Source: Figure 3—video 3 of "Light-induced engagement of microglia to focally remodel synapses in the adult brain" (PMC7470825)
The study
The authors use a two-photon laser to make tiny focal injuries at or beside single synaptic structures in the retrosplenial cortex of living, anaesthetised adult male mice, and test what part microglia play in structural changes of dendritic spines and axonal boutons.

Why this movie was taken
It belongs to the microglia-depletion experiment. The mouse was fed PLX3397, a CSF1 receptor inhibitor, for 4 weeks to remove microglia. A subset of cortical pyramidal neurons expresses EGFP (green); microglia express tdTomato (red). The movie opens with a title card, "Near-Bouton-PD": a laser line about 1 µm long was placed about 0.5 µm from a bouton, avoiding direct damage to the imaged axon. The caption calls the green structure a dendrite, but this type of experiment images axons. An orange line marks the laser target. Single panel; a basal image (0') is followed by images every 10 min from 10' to 120', with the time printed. No scale bar is stated for the movie.

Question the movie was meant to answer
In a microglia-depleted brain, what happens, if anything, to the axon and its boutons over 2 h after nearby photodamage, and is any microglial signal seen at the axon?

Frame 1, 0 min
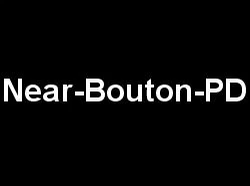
The system is a cortical axon and the immune cells that would normally patrol it. Pyramidal neurons of the retrosplenial cortex send out thin axons studded with boutons, swellings packed with synaptic vesicles and often mitochondria, where the axon contacts its partners. Cytosolic EGFP fills the axon, so a bouton's brightness roughly follows its volume. In the intact adult cortex most boutons persist for days, while microglia sweep the neuropil with motile processes. From other work, a small laser injury releases ATP, and microglial P2Y12 receptors sensing the resulting nucleotides steer those processes to the damage within minutes.

Here that responder should be largely missing: microglia depend on CSF1 receptor signalling to survive, and four weeks of PLX3397 blocks it. Damage placed about half a micrometre from a bouton therefore asks whether the axon remodels through its own response to the injury, or whether it needs microglial contact to do so. Any tdTomato signal reaching the axon would point to surviving microglia.

The opening frame is only the title, "Near-Bouton-PD", and shows no tissue. The axon's baseline shape, its bouton number and the completeness of depletion are all still unknown; the basal image must establish them.

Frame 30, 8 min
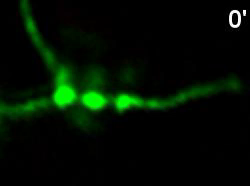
By the clock printed on the frame this is the basal state (0'), and the axon looks intact. Three EGFP-filled boutons sit close together along it, joined by thin shafts that look dark only beside such bright swellings; they hold about as much EGFP as the shaft farther along. This beaded form is normal for a cortical axon, where vesicles and often mitochondria widen the contact sites, so the gaps are not breaks. A second process meets the end bouton, which is slightly the largest. It is probably a collateral leaving at a branch point, though another axon crossing at nearly the same depth could look the same.

Faint, blurred EGFP patches flank the middle bouton on both sides of the axon, probably neurites above or below the focal plane. Because they are already here, later changes in them cannot simply be read as new growth.

No tdTomato process lies on or beside the axon, which fits effective depletion, although microglia outside this small field cannot be excluded. No target line is shown yet, so which bouton will be challenged is unknown. The boutons are saturated, so shape and continuity will report change better than brightness.

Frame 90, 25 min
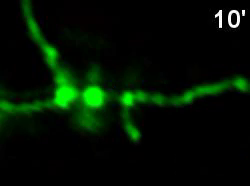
The axon appears to have answered the injury by putting out a new side process within 10 minutes. The laser line was placed beside the middle bouton. That bouton survives and has rounded up, but the process comes from its neighbour, on the side facing away from the damage. It is about one and a half times as long as the 1 µm laser line and ends in a slight swelling. Such speed suggests an actin-driven filopodium, probably triggered by calcium entry or by ATP or glutamate from the injured neuropil. The parent bouton looks smaller, perhaps because cytoplasm moved into the process.

A small point already marked this bouton's lower edge at baseline, so growth may have started from a stub. The whole axon also looks sharper now, so a focal shift exposing an existing process remains possible; persistence or further growth would help decide.

No clear tdTomato signal touches the axon, so visible microglial contact did not accompany this change.

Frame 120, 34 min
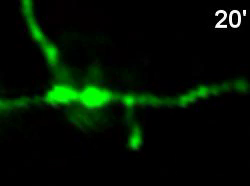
The challenged bouton is enlarging while the side process holds. The bouton's EGFP profile covers about half as much area again as at baseline, whereas the end bouton has hardly changed in area, so the challenged one is now the larger. Both have lengthened along the axon and the gap between them has filled, yet their centres remain as far apart as before: they spread rather than move together. Swelling, or cytoplasm shifting along the axon, would give this; saturation and focus contribute, but would be expected to enlarge the end bouton as well. The small parent bouton has shrunk further, so it may be one source.

The side process has persisted into a second time point, which favours a real outgrowth over a chance focal view without settling it. It has straightened and reaches slightly farther, about 2 µm from its parent bouton. EGFP now concentrates in a bulb at its tip, beyond a thin, dim neck, a form like a small terminal bouton, but EGFP cannot show whether vesicles or a synapse are there.

The shaft stays continuous. The second process has faded where it meets the end bouton, so a branch point remains unproven. Still no tdTomato process touches the axon, so these changes proceed without visible microglial contact.

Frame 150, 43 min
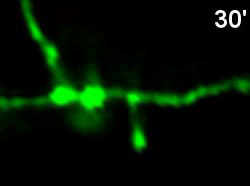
The challenged bouton remains swollen and the axon is holding its new side process rather than lengthening it much further. The bouton is slightly less drawn out along the shaft than at 20' but broader, so its profile is still more than half as large again as at baseline. The gap to the end bouton also stays nearly as full as at 20', so the change has lasted for two time points instead of reversing. The end bouton has grown much less, which favours something local to the challenged site, though saturation prevents a volume estimate.

The process keeps its dim neck and EGFP-rich tip bulb, which looks fuller, and its tip reaches about as far from the axon. Most of the visible extension therefore came within the first 10 to 20 minutes. Three consecutive time points with the same form make a chance focal view less likely. The cytoskeleton has probably stabilised, but EGFP cannot show whether a synapse is forming.

The second process again reaches the end bouton through a dim stretch, which favours a branch point without proving it. The shaft is continuous and no tdTomato process is visible, so the outgrowth persists without detectable microglial contact.

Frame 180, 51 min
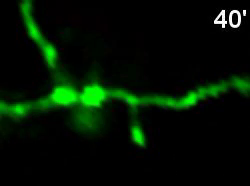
The side process has stopped advancing and may be starting to pull back. At 40' it keeps its dim neck and EGFP-rich tip, but the tip bulb is narrower and tapered, and the process is slightly shorter than at 30'. Actin-based protrusions commonly alternate between growth and retraction, so this weakens my suggestion that it had stabilised, though a small tilt or focus change could also account for it.

Its parent bouton has flattened, though it is still brighter than the shaft on either side. A small varicosity beyond the end bouton and a spot on the distal shaft both hold more EGFP. Cytoplasm could have spread along the axon, but the distal shaft as a whole has brightened, so better focus there would look the same.

The gap between the challenged and end boutons has partly reopened. The challenged bouton is smaller than at 30' but still about a third larger in profile than at baseline, so any swelling has eased without resolving. The axon is continuous, and still no tdTomato process touches it.

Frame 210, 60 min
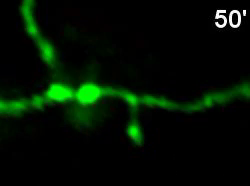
The side process is holding rather than collapsing. Its tip reaches almost as far from the axon as at 40', so the retraction I suggested has barely progressed, if at all. Within the tip, EGFP now peaks nearer the neck and tapers toward a dimmer end. Cytoplasm may be drawing back from the tip, as in an actin-based protrusion that has stalled, though a slight tilt would look similar.

The parent bouton is unchanged, a small swelling at the base of the process. The bright shaft spot beyond it has faded along with the whole distal shaft, and the second process and side-process tip are dimmer too. Focus therefore explains these differences more simply than cytoplasm moving between sites.

The challenged bouton is round and compact, but still about a fifth larger in profile than at baseline, while the end bouton has become smaller. That difference appears in a dim frame, so brighter imaging alone does not explain it. The axon remains continuous at this early stage. Still no tdTomato process touches it.

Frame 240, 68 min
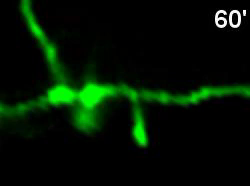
The side process has refilled rather than pulled back. At 60' EGFP fills its tip all the way to the end, the neck is much brighter, and the process is slightly longer than at 50'. That counts against my idea that cytoplasm was draining from the tip. The parent bouton has thinned to little more than shaft, so some of its cytoplasm may have moved into the process, although the distal shaft and second process have also brightened, which points partly to better focus. The base of the process now lies about 2 µm from the challenged bouton, against 1.5 µm at 10'. The shaft between them has lengthened or straightened, or the tissue has shifted.

The challenged bouton has enlarged again and become angular, drawn out along the shaft and toward a blurred EGFP-filled body on the side away from the injury. A faint patch lay there before the injury, so an out-of-focus neurite is the simplest reading, although its marked brightening leaves a second protrusion possible.

The second process now runs visibly into the end bouton, strengthening the case for a branch point. The axon remains continuous, and no tdTomato process touches it.

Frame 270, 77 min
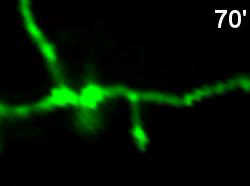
The side process is persisting as a stable structure more than an hour after the injury, reaching about as far as at 60', or slightly farther, on a thin, dim neck. Its tip again tapers to a dimmer end, and a small swelling is back at its base, much as at 50'. This back-and-forth means the refilling I described at 60' was probably no lasting change. Small exchanges of cytoplasm between tip and parent bouton are possible, but slight shifts in tilt or focus explain it as well.

The blurred body beside the challenged bouton has dimmed without extending or sharpening, which weakens the idea of a second protrusion and favours an out-of-focus neurite. The challenged bouton remains enlarged and is less drawn out along the shaft, with the end bouton almost touching it, as at 60'. The axon stays continuous, so nearby damage has still not caused visible degeneration, and no tdTomato process touches it.

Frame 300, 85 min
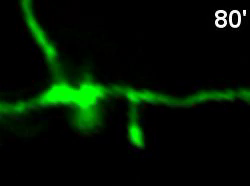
The challenged and end boutons now share one continuous EGFP-filled profile. The gap between them, nearly full at 60' and 70', has closed completely, and the end bouton also spreads farther along the shaft. Both boutons are larger in profile than in any earlier image, so this time the change is not confined to the challenged one. Cytoplasm or organelles may have entered the short shaft between them, but saturated signal and a slight focus shift could merge them too. Persistence is needed before calling this fusion.

The side process persists, with EGFP again filling its compact tip; it is perhaps marginally shorter, within its recent fluctuations.

The blurred body has brightened without lengthening, and a fainter haze lies opposite it across the challenged bouton. Both were there before the injury. Their alignment fits a neurite crossing at another depth, though a protrusion out of focus remains possible.

The axon stays continuous, and its sharp distal bend at 70' has smoothed out, so that bend was probably motion during scanning. No tdTomato process is visible.

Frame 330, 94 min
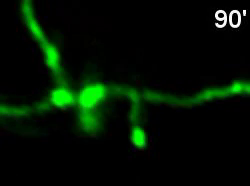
The challenged and end boutons are separate again, each more compact and joined by a dim shaft, so the merged profile at 80' was not lasting fusion. For the first time since 10', the gap is nearly as clear as before the injury. The end bouton has shrunk below its baseline profile, while the challenged bouton stays about a third larger than its own. Focus or motion probably made and unmade the merger, but a change affecting both boutons alike would not leave only the challenged one enlarged.

The side process keeps its length, with a rounder, well-filled tip on a thin neck. Its parent bouton has no distinct swelling left, and the process seems to curve straight out of the shaft. Cytoplasm may have moved into the process, but this swelling has come and gone before. The shaft just beyond the base is dim; with EGFP-filled axon on either side, thinning or defocus is likelier than a break.

The second process shows a fuller varicosity, perhaps just better focused. The blurred body has not extended, and no tdTomato process appears, so the new process still persists without visible microglial contact.

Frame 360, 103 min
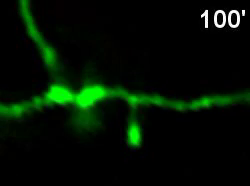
The axon is intact beyond the side process: the stretch of shaft that looked almost interrupted at 90' is filled with EGFP again, so that gap was most likely defocus rather than a break or lasting thinning. The parent bouton again shows as a small swelling where the process leaves, which corrects the impression at 90' that the process curved straight out of the shaft with its bouton used up.

The process itself persists, with a narrower, longer EGFP-filled tip on a thin, dim neck. Its reach is within its earlier fluctuations, so the axon is probably maintaining a stable protrusion rather than retracting it.

The challenged and end boutons have lengthened along the axon and the gap between them is filling again, but their centres remain about as far apart as at baseline, so they are changing shape rather than moving together. The challenged bouton is still about 40% larger in profile than before the injury. The blurred body has dimmed and spread into haze without extending, so its light does not explain that size, and an out-of-focus neurite is further favoured. No tdTomato process touches the axon.

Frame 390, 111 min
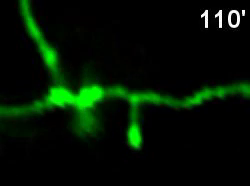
The axon is still maintaining the side process nearly two hours after the injury. The tip reaches about as far as before or marginally farther, and the neck now holds more EGFP along its whole length. Cytoplasm may have entered the neck, but the second process and the distal shaft have also brightened, so better focus is the simpler reading. A continuous neck supports a true outgrowth of this axon, although EGFP cannot show whether its tip holds vesicles or a synapse.

The challenged and end boutons are almost touching, closer to merging than at 100'. Similar closeness from 60' to 80' reversed at 90', so this gap is a poor measure of swelling. The challenged bouton's own size is steadier: it remains clearly larger than at baseline while the end bouton is about its original size.

The blurred body is narrower and seems to meet the challenged bouton, as it did at 60', 80' and 90'. It has not extended since, so an out-of-focus neurite still fits best.

The distal shaft has changed its curve without breaking, probably through tissue motion. No tdTomato process touches the axon.

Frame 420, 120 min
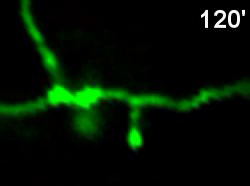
The axon ends the two hours intact, still holding its side process. The tip reaches as far as at 110', now as a more compact teardrop of EGFP. The neck has become uneven, with a faint bead near its base, perhaps a little cytoplasm passing along it, though a small focus change would look the same.

The challenged bouton remains about 40% larger in profile than at baseline, while the end bouton matches its original size. It has been larger than its neighbour in every image since 20', which makes lasting local swelling or gain of cytoplasm plausible, although saturation prevents a volume estimate. The two stay almost touching, as they also were from 60' to 80'. The blurred body is rounder and less joined to the challenged bouton, so a second protrusion again looks unlikely.

Over the whole movie, nearby damage neither eliminated the challenged bouton nor fragmented the axon, and the side process appeared and lasted without detectable tdTomato contact. This suggests axons can remodel without visible microglia, but one axon, with a possible stub at baseline, cannot show that the injury caused it or what microglia normally add.

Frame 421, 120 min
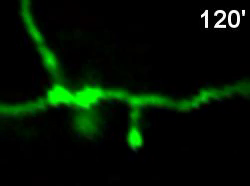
The axon shows no change here, because this is the same 120' image held at the end of the movie: the printed clock has not advanced, and the boutons, side process and shaft match the previous frame in every detail. It therefore adds no new time point. In particular, the nearly closed gap between the challenged and end boutons should not be counted again in favour of swelling, and the unchanged side process is not further evidence of its stability.

The reading at 120' stands. The challenged bouton survives, enlarged, on a continuous axon, the side process remains with its EGFP-filled tip, and no tdTomato process touches either. Whether the process would have lasted, or gained a synapse, lies beyond what this movie recorded.

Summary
Cortical axons carry boutons, swollen presynaptic sites joined by thin shafts, and microglia normally send processes to nearby damage. Here PLX3397 had removed most of that response. At baseline (0'), three EGFP-filled boutons sat on a continuous axon. After the laser line was placed beside the middle bouton, two changes followed. By 10' a side process stood on the neighbouring bouton, facing away from the damage and about 1.5 µm from the challenged bouton. By 20' it had a thin neck and an EGFP-rich tip, and it then stayed about 1.9 to 2.4 µm long to 120', while its parent bouton shrank. From 20' the challenged bouton itself was larger in profile than at baseline, by roughly 20 to 80%, and at every time point larger than the end bouton, which had been slightly the bigger. The gap between them filled at 20' to 30', 60' to 80' and 100' to 120', and was clearest again at 90', mostly through changes in their outline rather than movement together. Saturation and varying focus limit what this says about volume. The axon never fragmented, and no tdTomato process reached it.

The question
The movie answers this partly. The challenged bouton and its axon survived nearby damage for two hours: 30', 60', 100' and 120' all show both intact. Two hours is short, however, since even severed axons can take 24 to 48 h to fragment [PMC7677840]. A side process appeared between 0' and 10' and lasted to 120', but a small point at its base in the basal image means it may have been extended, or brought into focus, rather than newly formed. No tdTomato signal touched the axon in any frame. In two of the study's Near-Bouton-PD movies with microglia, tdTomato is plain around the axon by 10', so its absence here fits depletion. One of those movies is reported to show filopodia from the targeted and adjacent boutons too, so such outgrowth does not require microglia to be absent. One axon without an uninjured control cannot show that the injury caused the process, nor measure what microglia would have changed.

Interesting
1. The side process came from the neighbouring bouton, away from the damage. If new, it could mean that calcium or released ATP or glutamate triggers growth at a distance; presynaptic filopodia elsewhere form in response to activity [PMC13715708]. Confidence is low to moderate. Full z-stacks before injury, sham-laser axons and calcium imaging would test it.

2. The challenged bouton enlarged from 20' while the end bouton stayed near its original size and the parent of the process shrank. Injury-driven swelling, or cytoplasm or organelles moving along the axon, could do this. The difference between neighbours makes a general focus or brightness change less likely, but uneven focus and saturation keep confidence moderate. Faster, unsaturated imaging with a vesicle or mitochondrial marker and a second cytosolic dye would separate these.

3. The process settled into a bulb on a thin neck, resembling a terminal bouton. The form is clear, but its synaptic identity is a guess. Labelled synaptophysin in the axon, or electron microscopy of the same axon afterwards, would show whether it holds vesicles and meets a postsynaptic partner.

